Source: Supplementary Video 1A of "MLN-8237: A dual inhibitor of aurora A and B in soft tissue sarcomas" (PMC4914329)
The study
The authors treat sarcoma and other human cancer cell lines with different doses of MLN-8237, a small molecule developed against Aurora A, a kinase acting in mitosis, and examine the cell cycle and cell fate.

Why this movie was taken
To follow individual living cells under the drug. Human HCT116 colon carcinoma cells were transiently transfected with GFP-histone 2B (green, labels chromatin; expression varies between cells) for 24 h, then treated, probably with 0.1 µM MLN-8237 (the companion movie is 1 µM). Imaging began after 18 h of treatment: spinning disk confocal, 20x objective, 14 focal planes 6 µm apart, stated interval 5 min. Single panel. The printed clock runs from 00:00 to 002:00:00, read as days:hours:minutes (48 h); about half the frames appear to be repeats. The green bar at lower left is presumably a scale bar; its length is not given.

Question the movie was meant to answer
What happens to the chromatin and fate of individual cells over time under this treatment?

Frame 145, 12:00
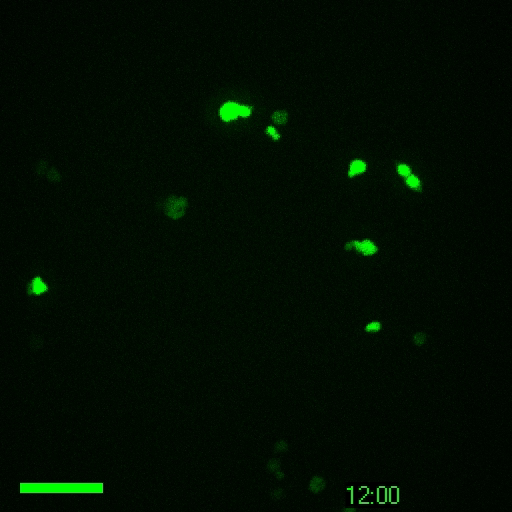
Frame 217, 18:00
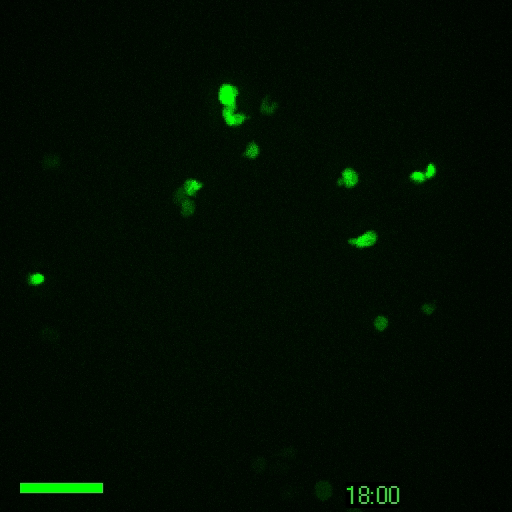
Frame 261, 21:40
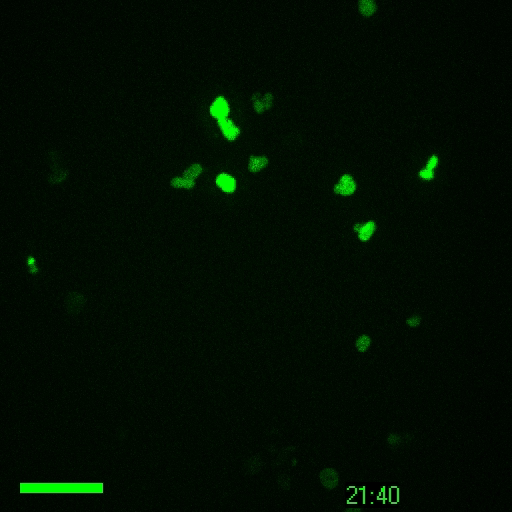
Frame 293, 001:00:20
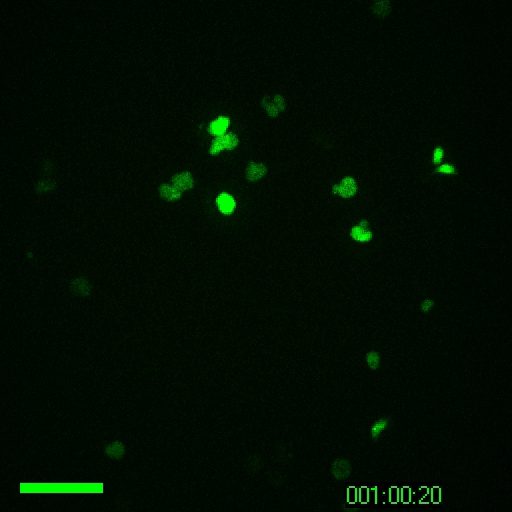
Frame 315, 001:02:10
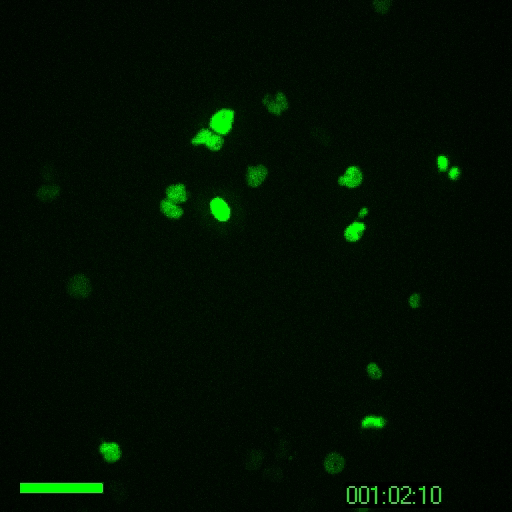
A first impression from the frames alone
Possible segregation in the cluster, producing a third chromatin body that becomes the brightest in the field. Seen: one large dim mass (10:55-13:40), darker in the middle at 12:00, resolves by about 15:00 into two brighter bars flanking a dimmer body. The notes report conserved total signal from 13:00 to 15:00. The upper body brightens from about 17:10, pulls away and becomes the brightest cell, while the other chromatin stays dim and two-lobed. Known: anaphase moves two sets apart from one mass, and transfected plasmids can be expressed after mitosis. Inference: this may be the only real, perhaps unequal, segregation in the movie, followed by unequal reporter expression in its products. An overlapped third cell entering the focal planes is the main alternative.

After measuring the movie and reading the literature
Origin of a brightening third nucleus stays open
In one cluster of drug-treated cells a third nucleus appears and becomes very bright, but the movie cannot show whether it is a neighbour that had just switched on the green marker or a product of a cell division six hours earlier; a chromosome separation at the moment it appears is unlikely.

The origin of the third nucleus cannot be settled from this movie: the test that would decide, the separate focal planes, is not available. This is one event in one cluster.

The shapes are real. A broad mass with a central hole and a dimmer nucleus beside it (11:40-13:30) becomes two bars flanking a dimmer body by 14:25-15:00. The upper bar then brightens, leaves and saturates, with the strongest halo among the five strongest objects from 22 h.

A chromosome separation at 14:10 is unlikely (about 10%). The cluster contains a mitosis, but an earlier one: one nucleus of the pair condenses at 06:10 and re-expands from 08:10 without two clearly separated sets. A compactness ratio reaching 1.5 then is only 1.06-1.11 at 12:00-14:00, with the caution that it covers the whole, enlarged cluster. Light is not merely shared out: corrected for common flicker, it rises from 15,000 units at 6.5-9 h to 28,000 at 13 h, 34,000 at 15 h and 93,000 at 19 h, with one flat stretch at 12.75-14.0 h.

Two readings remain. In the first (about 45%), a third cell overlapping the pair was switching on its marker. Three of three newcomers examined in two movies brighten from black with no visible parent, so this is ordinary in transiently transfected fields. In the second (about 35%), the earlier mitosis left two touching nuclei, which later parted and only one of which raised expression. Several measurements favour it over the first: the rise starts within about two hours of mitotic exit, the rise is uneven, and the main body seems to lose light when the upper body appears, from 19,000-22,000 to 13,000-16,000. Against it, the mass at 08:40-09:40 does not need a third body more than two-body controls do, and the lower body's light later stays flat.

A fit comparison shows extra structure from about 11:10 (error ratio 1.40-1.60 against 1.04-1.22 in controls), before the visible split. It is not specific, since visible three-body frames give only 1.07-1.36 and a nucleus with a hole would also raise it.

The source passages and figures 3 and 4 do not mention this event. Late expression of transfected DNA in one daughter is published (PMC8776997), as are failed and unequal divisions under this drug (PMC4171625). What is left is a caution that a new body in such a field need not be a daughter. Interest is low.

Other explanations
A. The mitosis at 06:10-08:10 left two touching nuclei (or one lobed nucleus); they parted at 14:10 and only one raised expression (about 35%). FOR: a real mitosis; irregular, elongated mass at 08:10-09:10; light and extra structure rise after exit; the main body's light falls at the split. Late expression confined to one daughter is published. AGAINST: no two clearly separated sets at 08:10-09:10; the lower body's light then stays flat; three-body fits at 08:40-09:40 improve no more (1.18-1.25) than in two-body controls (up to 1.22).
B. Anaphase at about 14:10 (about 10%). FOR: paired bars, partial loss of light from the main body, compact lower body that later spreads, flat total at 12.75-14.0 h. AGAINST: no condensation before, only about 6 h after the last mitotic exit, and a dimmer nucleus lies between the bars.
C. Other, including a lobed nucleus rotating or focus change creating apparent parting (about 10%). AGAINST: the bodies persist for over 30 h and growth survives flicker correction.

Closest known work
PMC8776997 (opened, passages read), the nearest: in HeLa and U2OS transfected plasmid is expressed only after mitosis, usually 2-5 h after segregation and alike in both daughters; late expression (given as after 500 min) was often confined to one daughter. Same: late, strong rise of a transfected reporter, possibly in one product. Differs: no drug, visible plasmid, known lineage. What is left as new: at most one uncertain case under MLN-8237.
PMC4171625 (opened, passages read): MLN8237 in U2OS gives long mitosis, multipolar or failed division, unequal nuclei and cells that stay close after division. No reporter switch-on.
Wang et al. 2016 (PNAS; cited in PMC8776997, not opened): unequal partition of plasmid clusters.
PMC4773363 (abstract only): one-to-four division in cells transfected with eGFP-H2B.

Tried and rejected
Background noise as flicker proxy (weak), replaced by four reference objects. First lower-right reference window lost its cells after 15 h. Tracking of the bottom-right newcomer and the companion-movie newcomer failed; both are visual only. Three-body fit unstable for upper/middle at 16:00-18:30. Two-versus-three-body model test is not specific. My first version put the third-cell reading at 60% and called the segregation reading not supported; a check and the timing after mitotic exit lowered that. The 2016 plasmid-partition paper was not in the index.

